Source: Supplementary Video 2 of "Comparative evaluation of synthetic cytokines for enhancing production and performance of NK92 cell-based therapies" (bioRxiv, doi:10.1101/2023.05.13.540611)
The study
NK92 is an immortalised human natural killer-like cell line, derived from a non-Hodgkin lymphoma and used in cancer cell therapy. It normally needs added IL2 to proliferate. The authors transduce NK92 with lentiviral vectors encoding different synthetic cytokines and compare the lines for growth, killing of tumour cells and effects on neighbouring cells.

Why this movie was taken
It is one of three growth movies (empty-vector control, membrane-bound IL2, membrane-bound IL15). According to the supplementary list, this one shows NK92 expressing membrane-bound IL2, a fusion of IL2 to the receptor chain IL2Rβ. The cells are cultured in cytokine-free medium with no tumour cells added. Single panel, greyscale, apparently transmitted light; no fluorescent marker is evident. The printed clock runs from 00h00m to 89h37m. Frame interval, magnification and scale are not stated for this movie. Background brightness is uneven, and brightness and framing differ between the first and last frames.

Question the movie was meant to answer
How do the number, arrangement and appearance of these NK92 cells change, if at all, over several days without added cytokine?

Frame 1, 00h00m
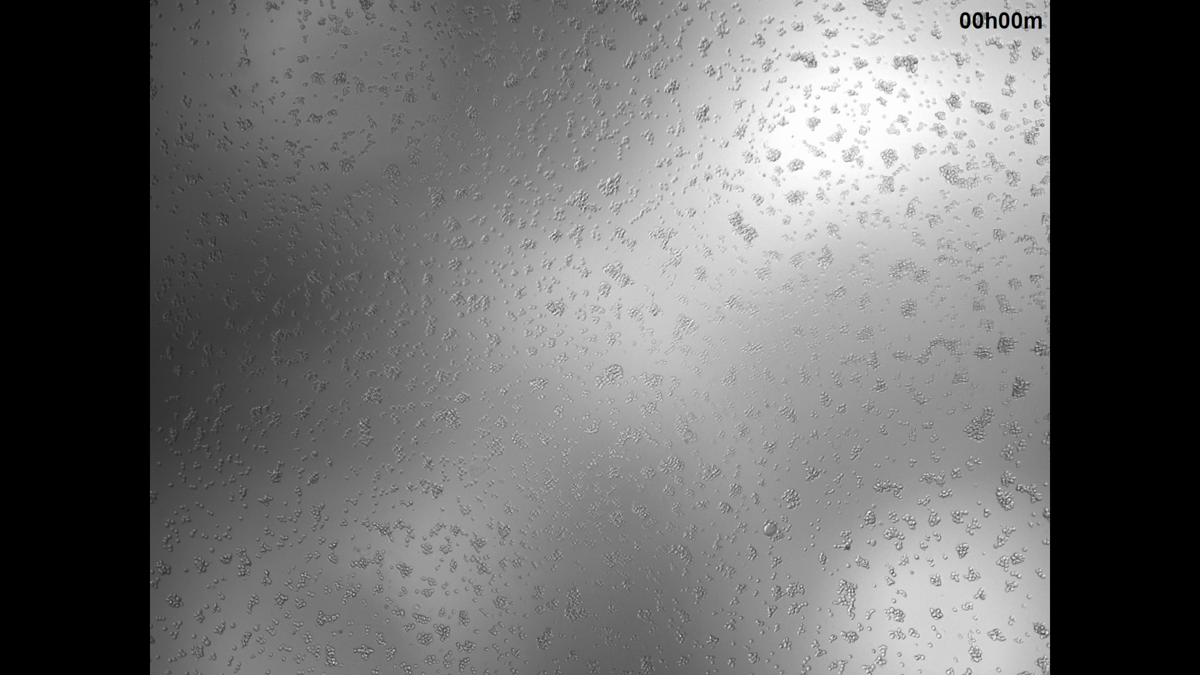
NK92 cells are lymphoid cells that grow loosely in suspension and stick to one another. They normally depend on IL2 from the medium, which binds the receptor chains IL2Rβ and γc (with IL2Rα raising affinity). The paired chains activate JAK1 and JAK3, and then STAT5, PI3K-AKT and MAPK signalling, which sustain survival and drive division. Without that input, IL2-dependent lymphocytes generally stop cycling and die over days. Here the cells carry their own ligand: IL2 tethered to IL2Rβ should engage its receptor and recruit γc on the same membrane, keeping the pathway on without added cytokine. The movie tests whether that suffices for days of growth; with no tumour cells present, killing is not being tested.

At the start, the cells lie dispersed across the well floor as rounded singles, pairs, short chains and small clumps of up to a few dozen cells, with ample free space between them. Individual outlines remain distinct within most clumps, so these are loose, shallow aggregates, probably left over from the parent culture or formed as the cells settled. Few cells look shrunken or fragmented, so there is no sign of widespread death, but one unlabelled frame cannot show whether they are signalling or cycling. Expansion should fill the gaps and enlarge the clumps, though clump growth alone could also come from cells merely gathering.

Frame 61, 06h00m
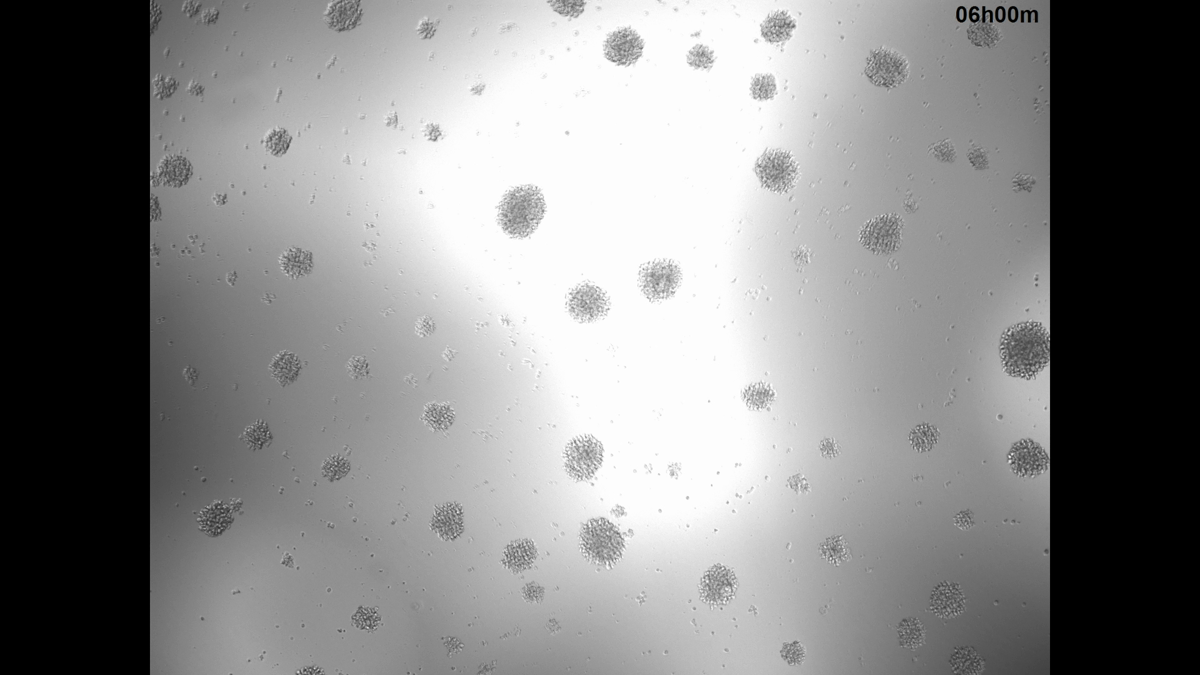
The NK92 cells have gathered: within six hours most singles, chains and flat clumps have given way to a few dozen compact, rounded aggregates, with small clusters and scattered cells left between them. The largest are denser and darker, so they are probably several cell layers deep. This is too fast for division to explain, since NK92 generally doubles over a day or more. The gaps widened rather than filled, so aggregate size cannot yet be read as growth.

Probably the cells crawled or drifted into contact and stuck through homotypic adhesion, such as LFA-1 binding ICAM-1, which IL2 signalling can strengthen in lymphocytes. Cohesion and cortical tension would then round the groups. Fluid movement may have helped collect them, and no frames show the merging itself. Aggregation fits viable, adhesive cells, but it does not show that tethered IL2 is responsible, because NK92 normally clumps and residual cytokine signalling could persist this early.

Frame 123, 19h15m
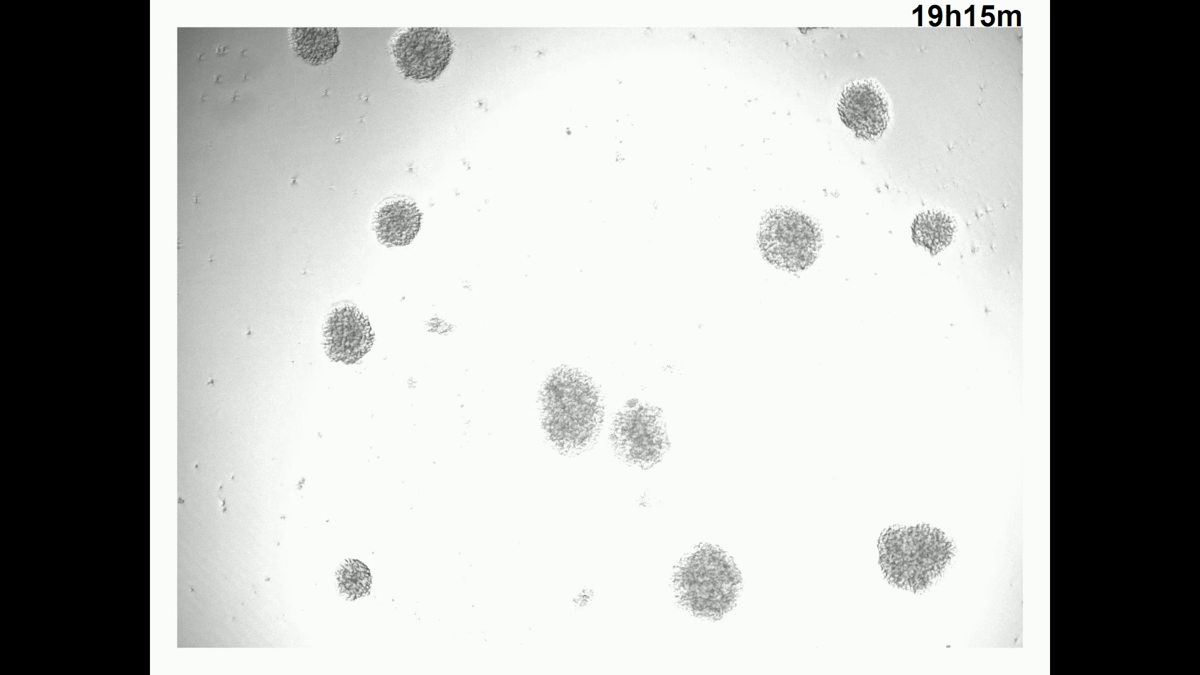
The NK92 cells have probably kept coalescing: about a dozen mostly larger aggregates now stand where there were a few dozen, and most of the small clusters between them are gone. The merging fell in an unrecorded gap of about 13 hours and the framing has changed, so individual aggregates cannot be traced. Two central aggregates lie almost side by side, and another has a broad, uneven outline, as expected if groups meet, adhere and then slowly round up as cells rearrange to maximise contacts.

Fewer, larger aggregates need not mean more cells. Some division is possible by now, but the total area they cover has not clearly risen, and hidden depth prevents a count. The aggregates stay cohesive, with a granular texture of packed cells and no obvious crumbling, which fits continued viability. The scattered small bodies could be unattached cells or debris, and overexposure may hide others. Persistence at 19 hours is compatible with tethered IL2 support, but it is too early to demonstrate it.

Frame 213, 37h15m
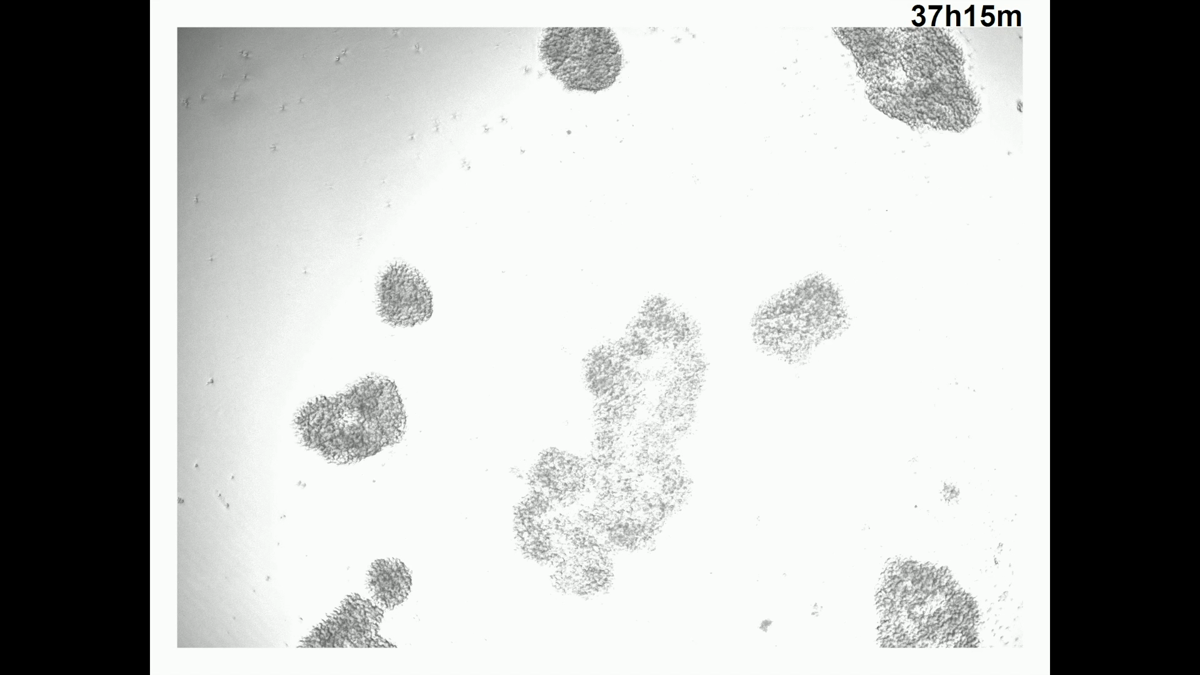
The NK92 aggregates are now fusing faster than they can round up, and the cell mass is probably also growing. At 25 hours the groups were still mostly compact; by 31 hours a broad, lobed aggregate lay beside a rounded one, and by 37 hours a single multilobed body occupied that region, most simply explained by their joining. Its lobes probably mark former aggregates whose cells have not yet rearranged into a sphere.

The total area covered by cells has roughly doubled, so proliferation is now plausible and fits IL2Rβ-tethered IL2 sustaining the cycle. However, aggregates shift widely between frames, so some may have entered from outside, and flattening would also enlarge their area. Pale centres, also present in aggregates away from the middle, suggest thinning or incomplete packing there; overexposure exaggerates this centrally. Core death is possible but unproven, since margins remain cohesive and little new debris appears.

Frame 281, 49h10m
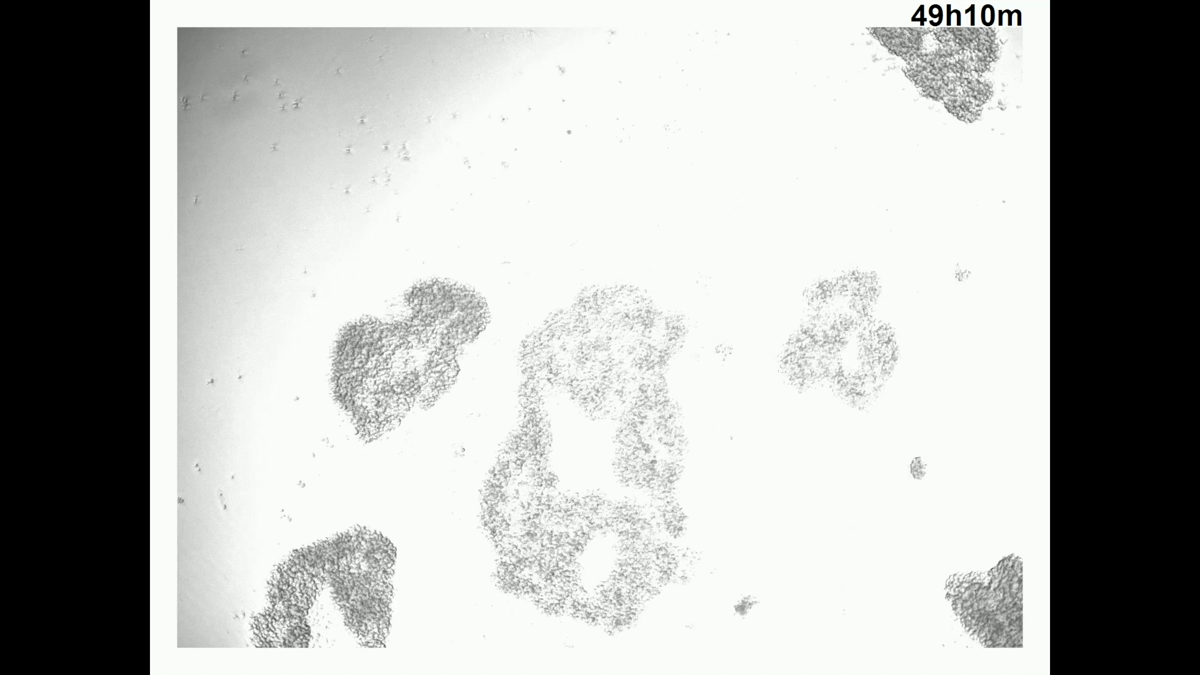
The NK92 aggregates are behaving less like settling spheroids than like loose, motile collectives that fuse, stretch and fold. The small rounded aggregate nearly touched its two-lobed neighbour at 43h40m and had joined it by 45h10m; the joined body extended a hook-like arm, then drew in to a more compact shape by 49 hours. The large central aggregate opened into a loop around two gaps, and a pair near the lower edge became an arch. Probably cells crawl over one another while homotypic adhesion holds them together, though fluid drift may also pull on them.

The pale centres now look less like core death. The left aggregate, pale in the middle at 37 hours, had opened to one side as a C by 42h40m and unfolded into two lobes by 43h40m; a fresh gap appeared after fusion at 45h10m and was filled again by about 47 hours. Gaps that open, move and close with little debris point to rearrangement. Overexposure may exaggerate the central gaps.

The groups that stayed in view cover about half as much area again as at 37 hours. That is more than one 12-hour interval of division would give if NK92 doubles in just under 30 hours (PMC12191011), so spreading probably adds to any proliferation under tethered IL2. No divisions are resolved.

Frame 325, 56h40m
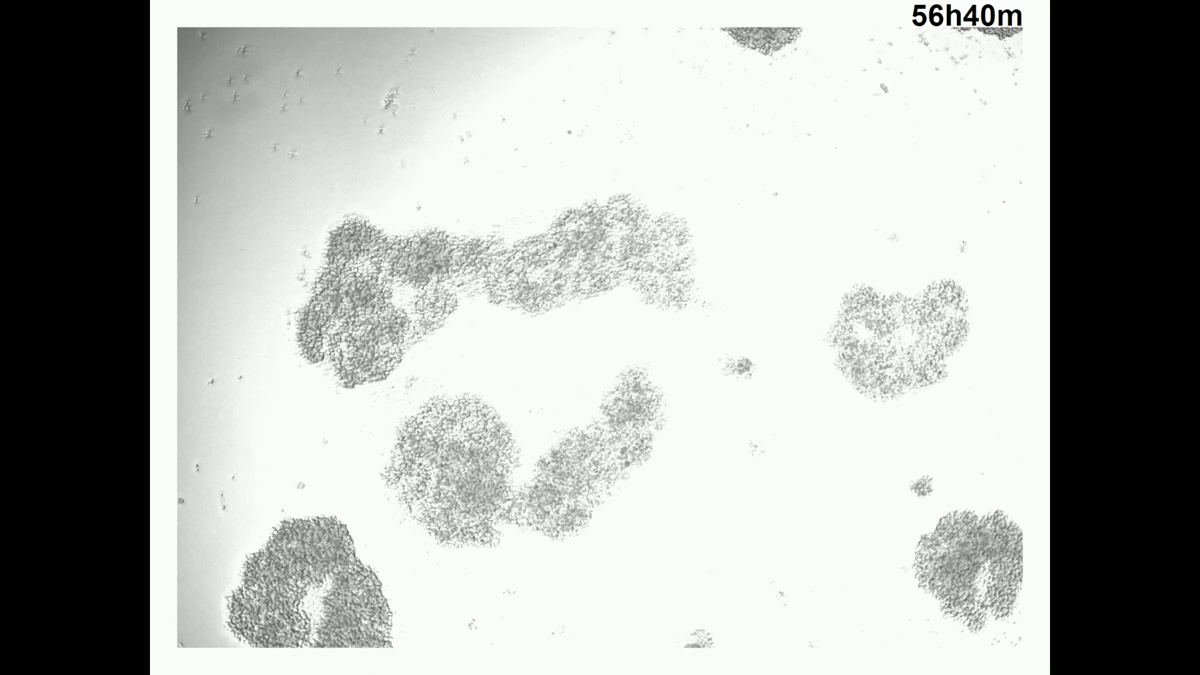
The NK92 aggregates now split as well as fuse, so their number is not simply falling through coalescence. The large central loop thinned at its upper right and then its left side, and by 55h10m it had parted into an upper arc and a lower crescent. By 56h40m the arc had joined the left aggregate through a continuous bridge of cells, while the crescent had become a rounded mass linked by a narrow neck to an elongated arm. Probably crawling and contraction pull on thin strands until the cell-cell contacts there give way, and freed edges re-adhere on meeting another group. Neighbouring parts moved differently, so uniform drift cannot explain this, though local flow could contribute.

The left aggregate opened into a ring by 50h10m and had largely closed again by 56h40m, further weakening the case for dead cores. Such sustained remodelling implies living, adhesive cells, compatible with tethered IL2 support. The groups that stayed in view cover only about 13% more area than at 49 hours, a rise that slow division or changes in packing could each produce, so this interval adds little evidence for proliferation.

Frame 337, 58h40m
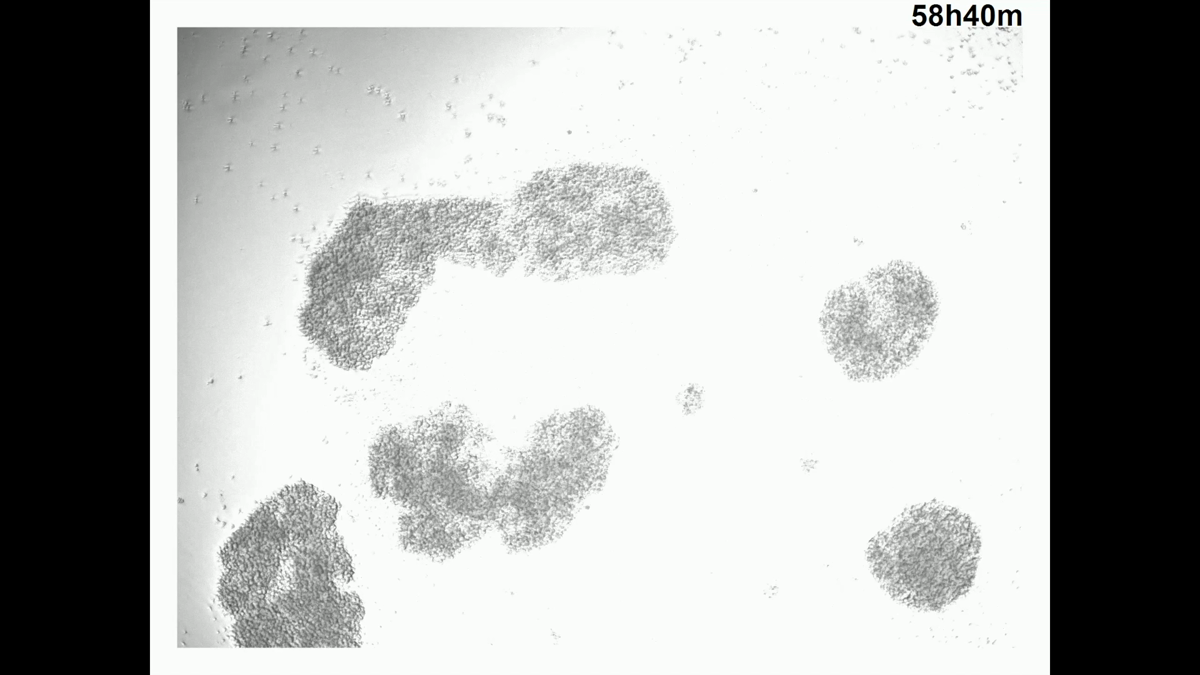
The NK92 aggregates now mostly consolidate: cells fill gaps and draw edges in, so cohesion outweighs splitting over these two hours. The gap in the upper left body narrowed to a pinhole and closed by 58h10m as its bridge broadened, while the joined arc rounded into an oval; a notch and faint seam still mark their border. The far-right cup also rounded up. The lower right aggregate closed its slit within 30 minutes, became uniformly dense, and probably absorbed the small cluster beside it, which gave way to a bump on its margin. Probably cells crawl into the gaps while adhesion and cortical tension minimise free surface.

Remodelling is not one-way: the lower rounded mass became lobed and notched even as its neck to the arm thickened.

Several aggregates shifted the same way past stationary specks, so flow probably carries them too. Compaction makes covered area a poor measure of number, so sustained cohesion supports viability under tethered IL2 but not new growth.

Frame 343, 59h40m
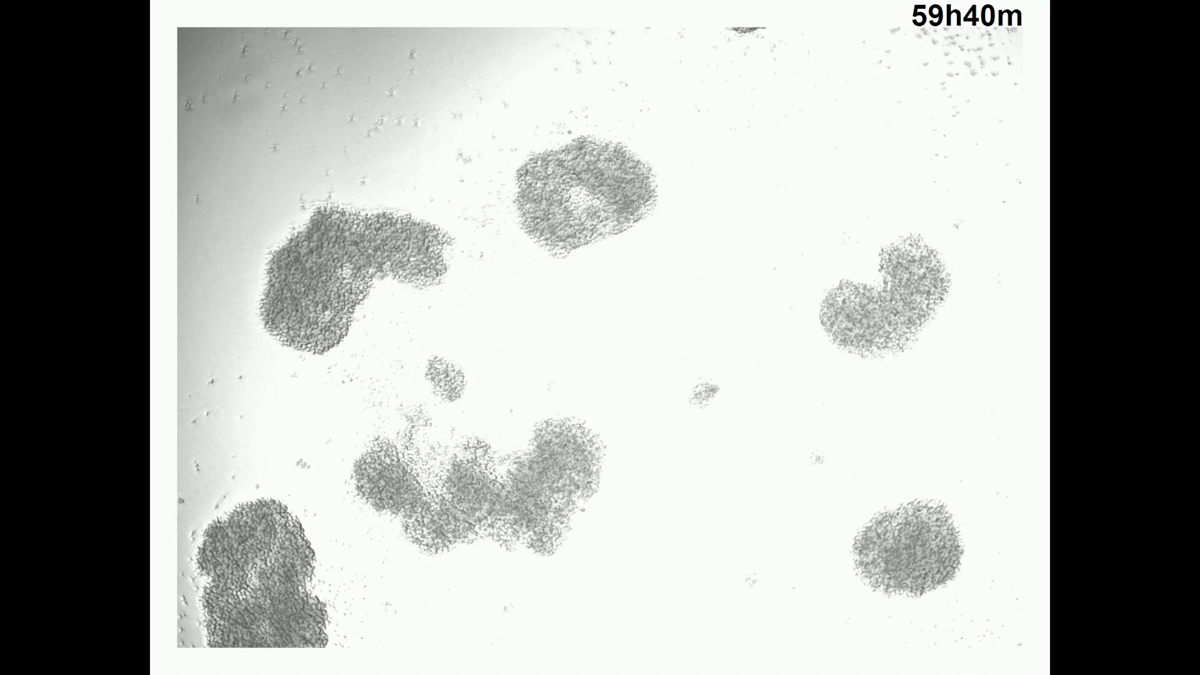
The NK92 aggregates swing back toward splitting, so the consolidation in the last note was only a passing phase. The upper pair parted within 30 minutes along the faint seam where they had joined, leaving a few stray cells that mark the broken bridge. The join was probably still a shallow contact with few cells interleaved across it, so contraction on either side, perhaps helped by flow, could pull it open. The left piece then drew its torn end into a smooth hook, while the freed oval opened a central gap.

The lower mass thinned between its lobes and probably shed the small cluster that appeared at its upper edge by 59h10m and then stood clear. Yet its neck to the arm kept broadening, so the two parts now form one W-shaped body. The far-right aggregate reopened its notch.

Such quick reversals fit weak, renewable adhesion between live cells. They show no clear change in cell number, so they neither support nor weaken growth under tethered IL2.

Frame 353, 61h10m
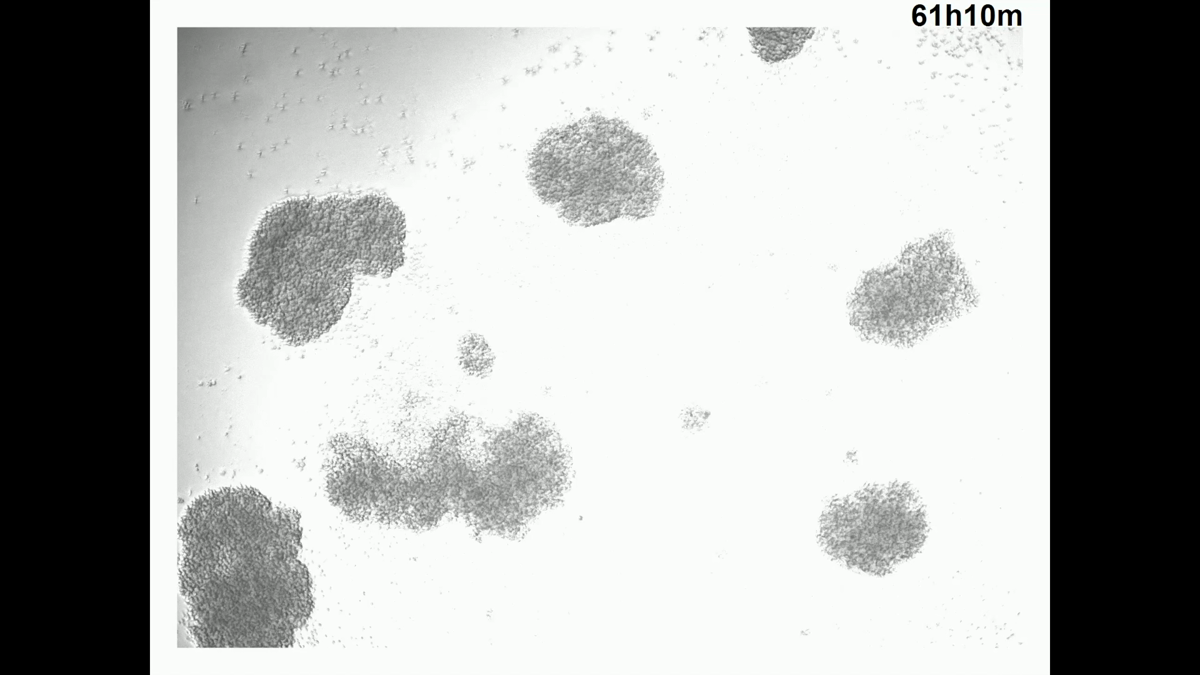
The NK92 aggregates return to consolidation, with most gaps closing from within. The freed upper oval shrank its central hole by 60h10m and had filled it by 61h10m without widening, so cells probably crept inward and packed together rather than multiplying to fill it. The pale centre of the lower-left aggregate closed too, again arguing against a dead core. The left body drew its hook into a short, blunt arm, and the far-right aggregate lost its notch, as expected if adhesion and cortical tension reduce free surface.

The lower W-shaped body straightened into a broad band as its lobes merged at the base, but its upper side stays frayed, with loose cells nearby. These may be shed cells or debris; the small cluster also remains separate.

Neighbours moved in different directions, so uniform flow is not enough. Another aggregate moved in from above, confirming that cell mass enters the view. Sustained remodelling supports viability under tethered IL2, not measurable growth over 90 minutes.

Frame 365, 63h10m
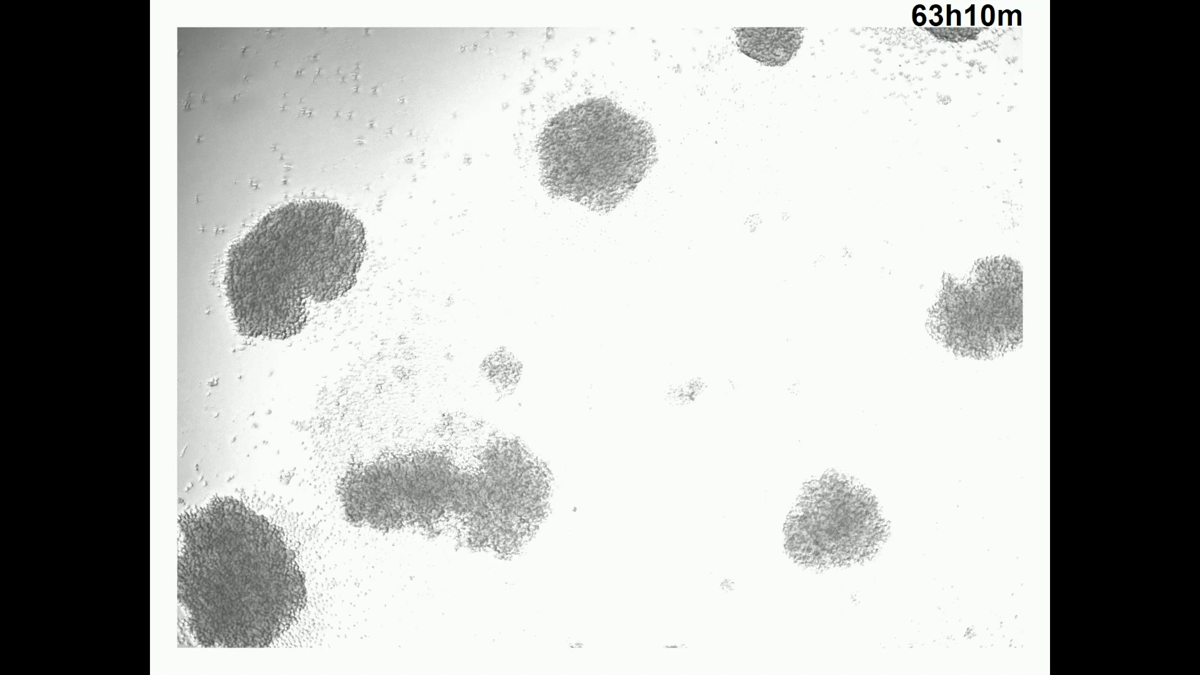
The NK92 aggregates keep compacting, but more unattached cells or fragments now lie around some of them. The upper oval tightened into a smaller, denser, rounder body. The left body drew in its blunt arm until it was nearly oval at 62h40m, then its notch deepened again by 63h10m, so contraction still pulls against incomplete packing. The lower-left aggregate smoothed its lobes. Probably adhesion and cortical tension are squeezing out free surface, with cells stacking more deeply.

The lower band lost its frayed middle lobe and is now a dense bar joined to a rounder lobe. A loose field spread above it over the same two hours, and a halo appeared beside the lower-left aggregate. Shedding of weakly attached cells is the likeliest source, though flow or a focus shift could contribute, and some bodies may be dying cells.

The far-right aggregate notched again while drifting partly out of view, and another entered from above. Smaller covered area therefore cannot be read as cell loss, nor does this interval show growth under tethered IL2.

